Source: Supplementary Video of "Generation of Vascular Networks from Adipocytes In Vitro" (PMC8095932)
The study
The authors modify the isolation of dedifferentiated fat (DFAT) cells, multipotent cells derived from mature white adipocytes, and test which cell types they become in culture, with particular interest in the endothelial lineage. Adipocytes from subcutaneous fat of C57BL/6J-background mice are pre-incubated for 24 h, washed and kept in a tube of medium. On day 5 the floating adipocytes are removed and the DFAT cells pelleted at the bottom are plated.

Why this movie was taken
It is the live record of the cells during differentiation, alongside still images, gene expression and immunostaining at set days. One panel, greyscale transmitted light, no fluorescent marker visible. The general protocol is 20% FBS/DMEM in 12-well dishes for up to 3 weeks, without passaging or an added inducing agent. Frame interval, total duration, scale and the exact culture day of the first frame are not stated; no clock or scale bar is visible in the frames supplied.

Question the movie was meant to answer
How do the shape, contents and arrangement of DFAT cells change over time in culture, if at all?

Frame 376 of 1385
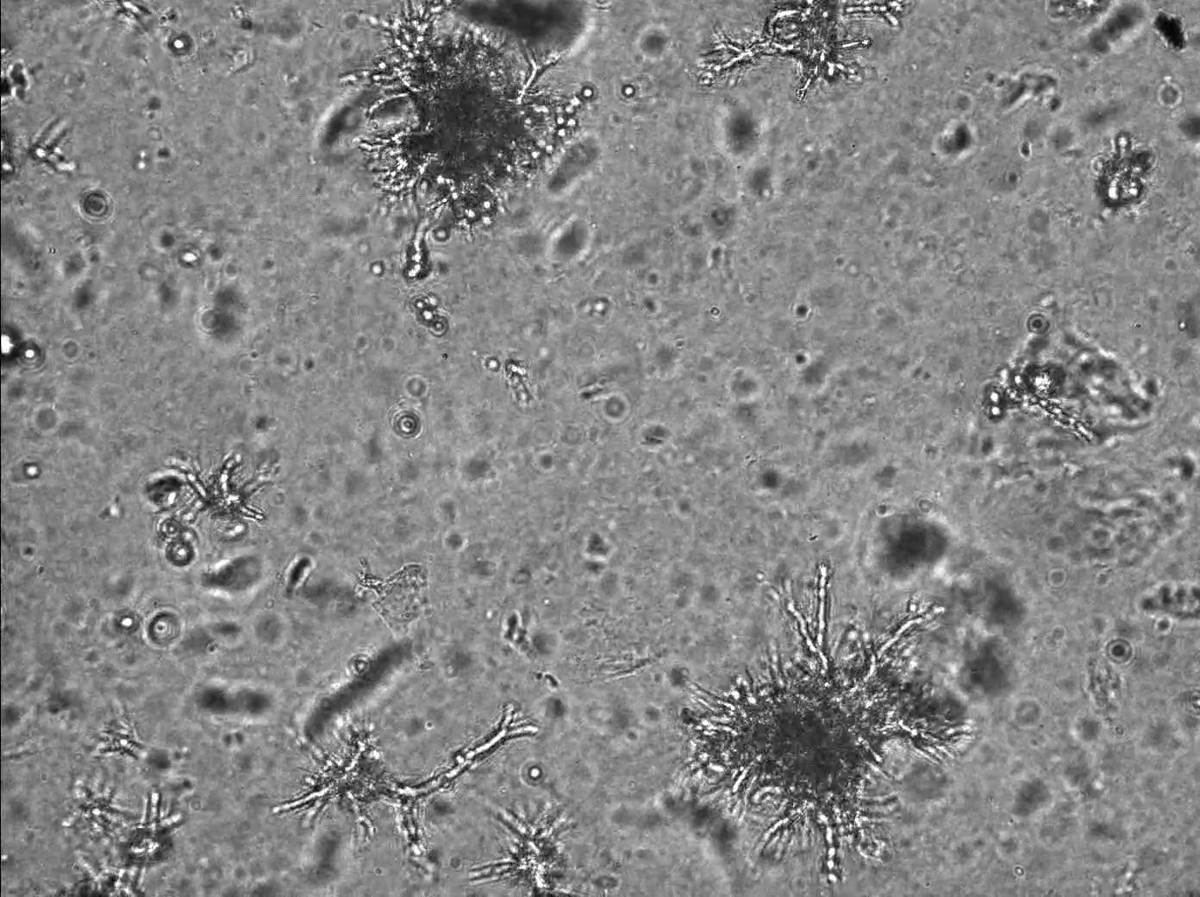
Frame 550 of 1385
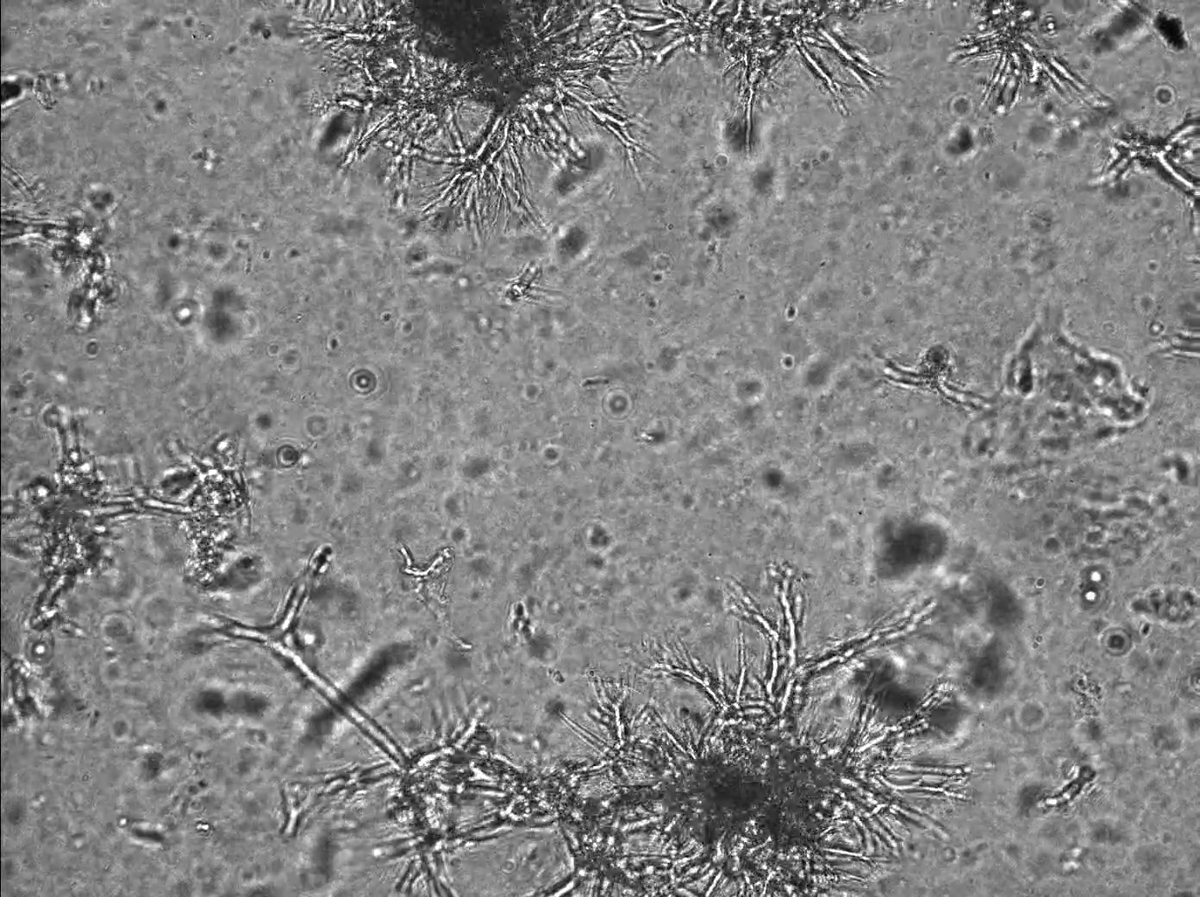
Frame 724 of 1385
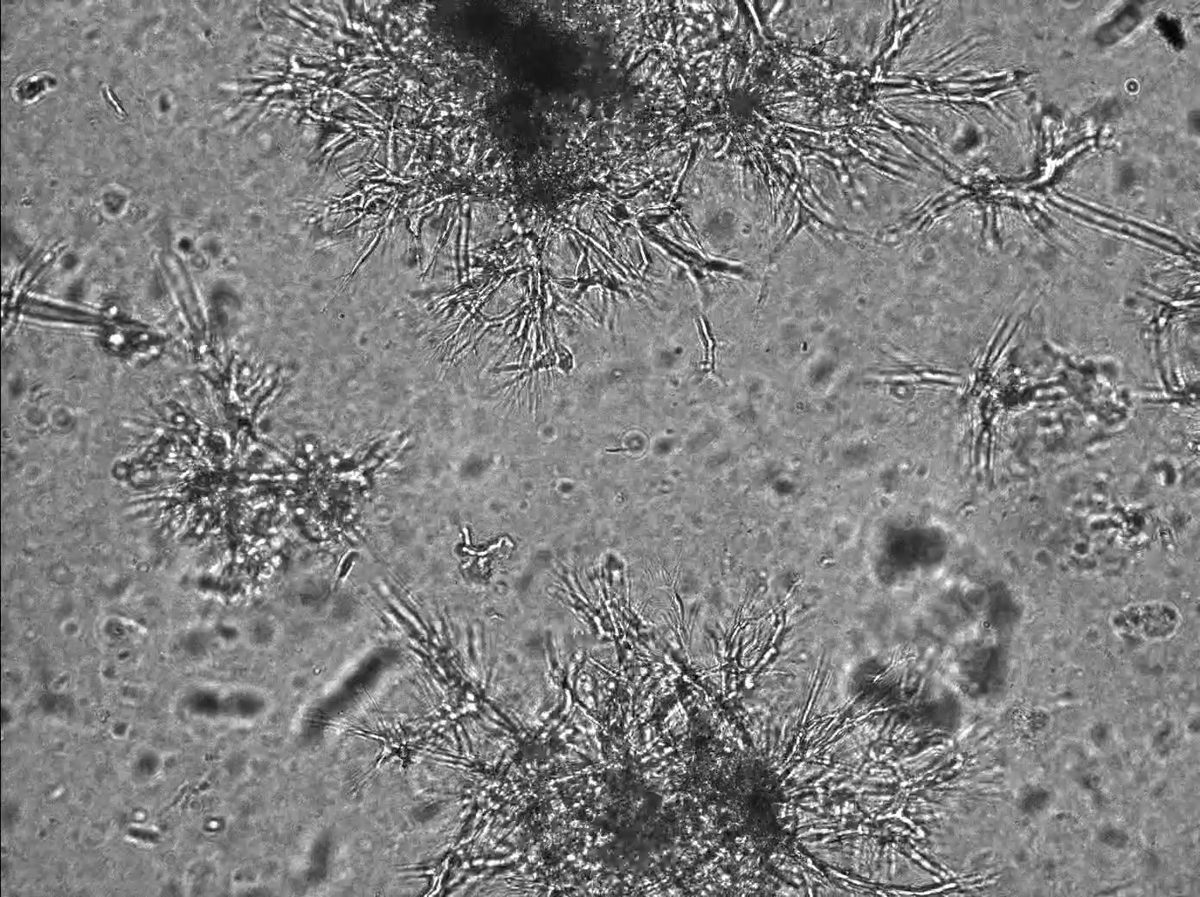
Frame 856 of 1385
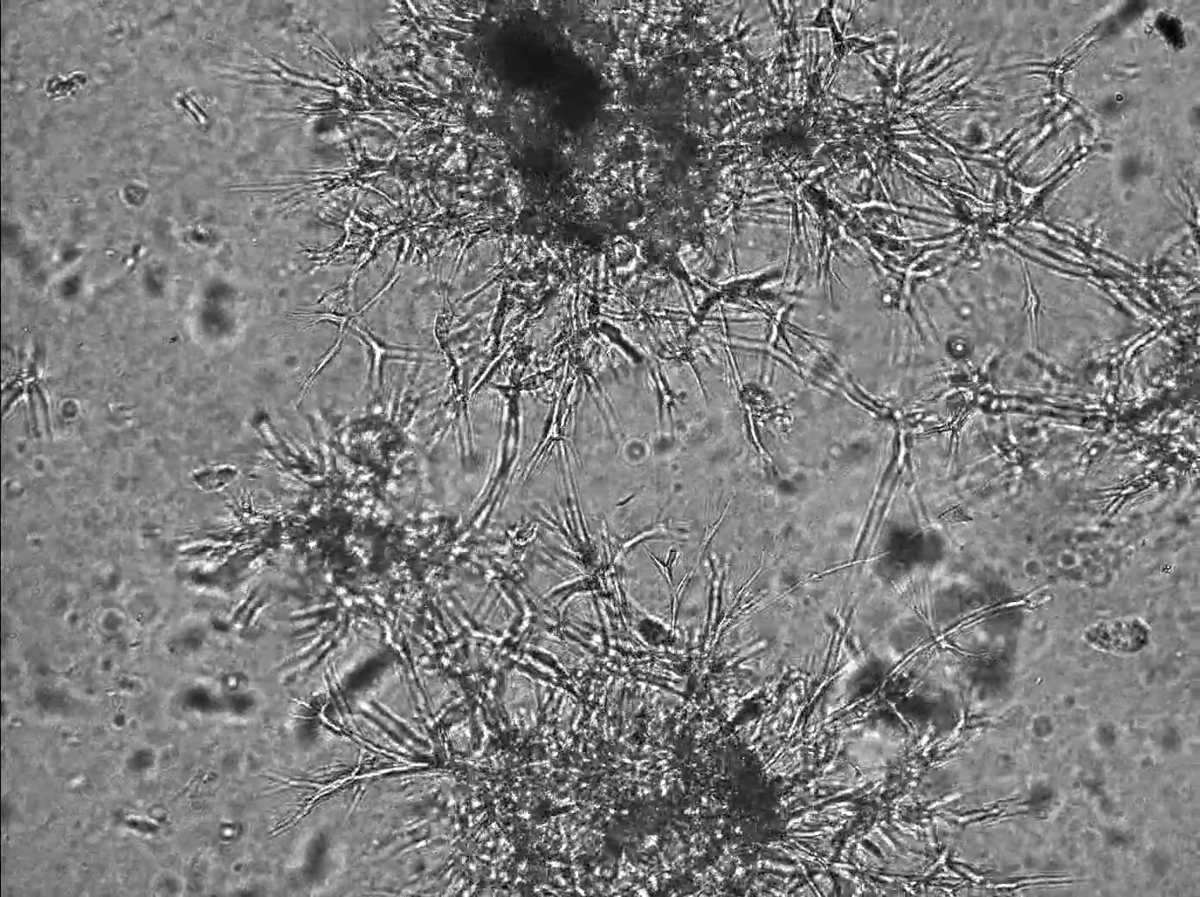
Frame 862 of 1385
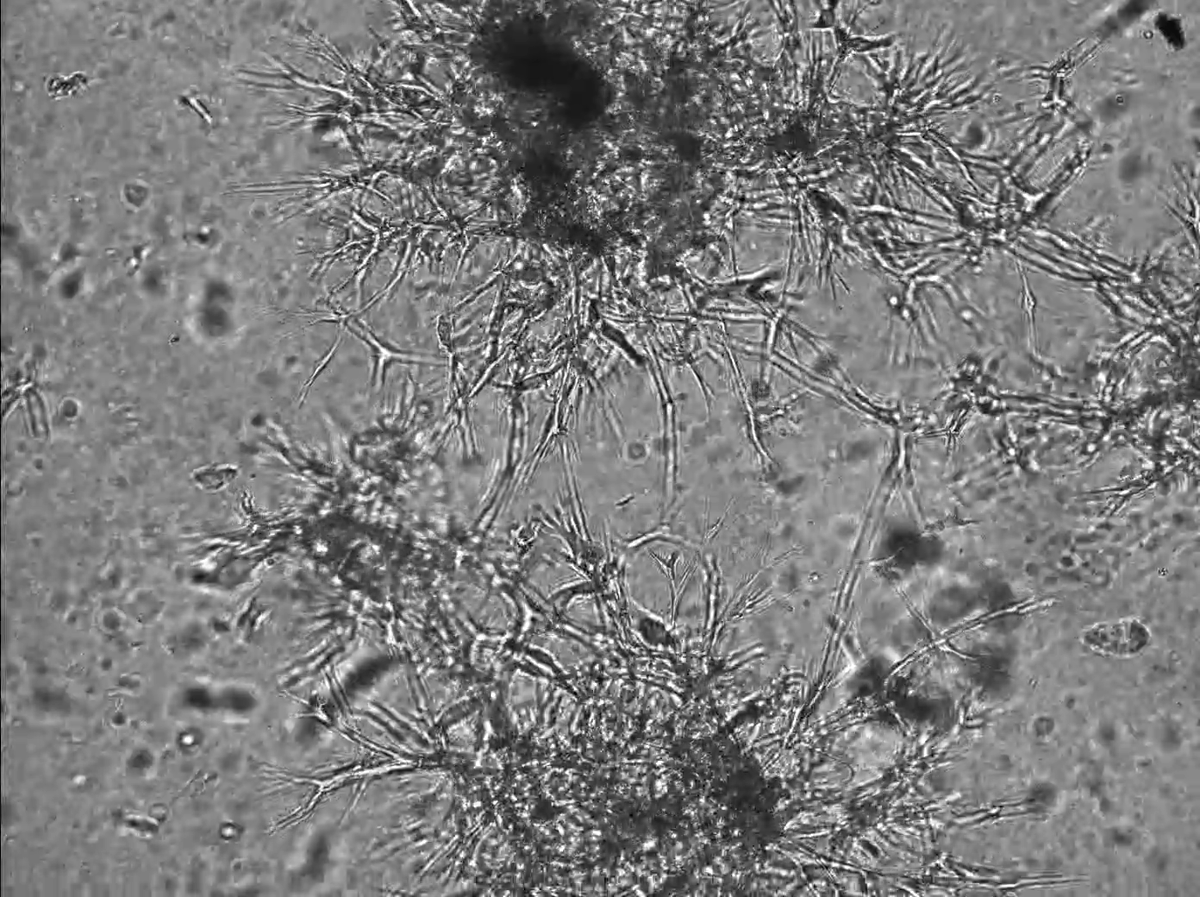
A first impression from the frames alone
In-focus specks on empty ground move with the distant masses, as if a compliant layer is being pulled. Seen: the sharp ring, rod and dot keep their places early, shift slightly toward the upper mass until about frame 475, then reverse and move toward the lower star through about 750-860. Large blurred objects in the same close-ups stay put, so stage drift does not explain it. The shift begins while no cell visibly touches the specks. The rod travels farther than the ring and passes from beside it to below it, so they may lie at different depths or be held differently. The reversal roughly matches the upper mass retreating and then returning. Inference: the cells may be deforming a soft layer over the plastic, such as secreted matrix, a serum-derived film or an undescribed gel coating. The notes used fixed objects as proof of a static background, but those objects may lie outside the cell plane. A compliant layer could pass force between aggregates before their strands meet. Established: contractile cells can pull on and align soft matrix over distances much longer than a cell. Slow fluid drift or unseen thin processes could also move the specks.

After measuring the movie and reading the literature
Fat-derived cells seem to drag soft bedding
In one movie, 275 of 328 specks tracked on ground that looks empty of cells shifted by more than 5 pixels in an ordered pattern while blurred background marks stayed nearly still, which suggests that these fat-derived cells sit on or in a soft layer that the published methods do not mention.

What could not be tested comes first. There is one movie and one field, with no force inhibitor, matrix stain or beads. Who pulls, and on what, is inferred.

The motion itself is seen. Specks on ground that looks empty of cells were followed forwards and back. From frame 319 to 475, 358 of 612 moved more than 5 px; from 475 to 634, 275 of 328 did. The movement is ordered. First, 53 of 60 blocks of the field moved toward the upper mass; then 34 of 36 moved toward the lower one, with the sides closing in. At left, 32 of 36 specks moved right while 16 of 22 at far right moved left. The ring, rod and dot named by the first reader follow this course, turning at frames 460-520.

Stage drift cannot do this: a corner mark stays within 0.2 px and a large blurred object in the sample within about 1 px. Nor does simple flow fit, because four specks keep formation while a free droplet passes the other way. Sharp specks move more than blurred neighbours, as if a layer were sheared above a fixed base.

The link to the cells is weaker. The specks turn about when the upper mass does, and speed falls with distance from it. Central speck velocity correlates with it (0.80), but a time-shifted series can reach 0.83 in the later bins. The lower mass shows neither sign, so the late phase looks like a layer carried by the returning upper mass rather than pulled by the lower star. Before frame 370 the upper mass moved with little effect on the specks. One measurement disagreed: coarse block matching found almost no sideways shift at left, probably because it locked onto static blurred objects. Contact with cells was judged by eye only.

All four figures and the text of the source paper were examined. No gel, coating or substrate motion is reported, and the paper says that no inducing agent was added. The simplest reading is an unmentioned gel under or around the cells in this movie, which might shape its networks. That is a question for the authors, not a finding against them.

The kind of event is known: endothelial cells drag Matrigel and embedded beads as networks form (PMC6327038; PMC6834294; PMC10797481). What remains new is the case: DFAT cells, and a soft layer where none was declared. That the cells made the layer themselves remains open but less likely.

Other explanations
1. Stage or sample drift. For: about 1 px blob wobble and en-bloc vertical steps. Against: 32 of 36 left specks go right while 16 of 22 far-right specks go left. 0.03 as main cause; a minor contributor.
2. Slow fluid drift of floating debris. For: some ring droplets drift freely. Against: specks keep formation while a droplet crosses the other way; reversal with the upper mass. 0.04.
3. Unseen thin processes carrying each speck. For: transmitted light could miss them; the distance test failed. Against: hundreds of specks move in order over hundreds of pixels. 0.05.
4. Tracking artefact. For: coarse block matching disagrees at left. Against: forward-back check, synthetic shift, and motion visible by eye. 0.01.
5. The layer moves for another reason (gel edge slipping, swelling, or pulled by cells outside the field) and carries the masses. For: little coupling before frame 370; lower mass does not act as a source. Against: convergence inside the field in both phases. 0.12.

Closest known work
PMC6327038 (opened), nearest: tracked beads show HUVECs deforming and recruiting Matrigel during network formation; in synthetic fibre matrices inhibitors of actomyosin reduced displacement. Same: particles dragged with network assembly. Differs: declared gel, endothelial cells.
PMC6834294 (passages opened): contractile cells remodel Matrigel; movies captioned 'co-movement of cells and the gel substrate' (HUVEC, HT29). Differs: declared gel, other cells.
PMC10797481 (passages opened): bead displacements up to 250 um from an endothelial cell; directed extension before contact. Differs: synthetic fibres, single and paired cells.
Abstract only: PMC6478854, PMC11118126, long-range mechanical signals in collagen or Matrigel.
Left as new: the same kind of sign in DFAT cells, in a culture reported without gel. Searches found no such report for DFAT cells.

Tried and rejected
- Noisier tracker suggested the early phase was mostly uniform (cosine to upper mass 0.40 vs 0.39 null; -0.03 after removing the mean). The checked set does not support that: 53 of 60 blocks toward the upper mass, permutation p<0.001. Blocks are spatially correlated, so p is optimistic; after removing the mean only 34 of 60 point that way.
- Lower mass as pacemaker: r=-0.10 and no fall of speed with distance.
- Velocity correlation 0.80 as proof of coupling: a shifted series reached 0.83; kept as moderate support only.
- Last phase 634-790: direction to the lower mass within the shuffle range (0.14 vs 0.17), fewer tracks (132); no claim made for it beyond the named specks.
- Automatic distance to nearest cell: discarded.
- Rod template after frame 700: captured by the ring.
- Blurred rod at left as fixed control: template hit its search limit.
- Splice at 390-394: motion spread over several frames at about 0.6 px each.

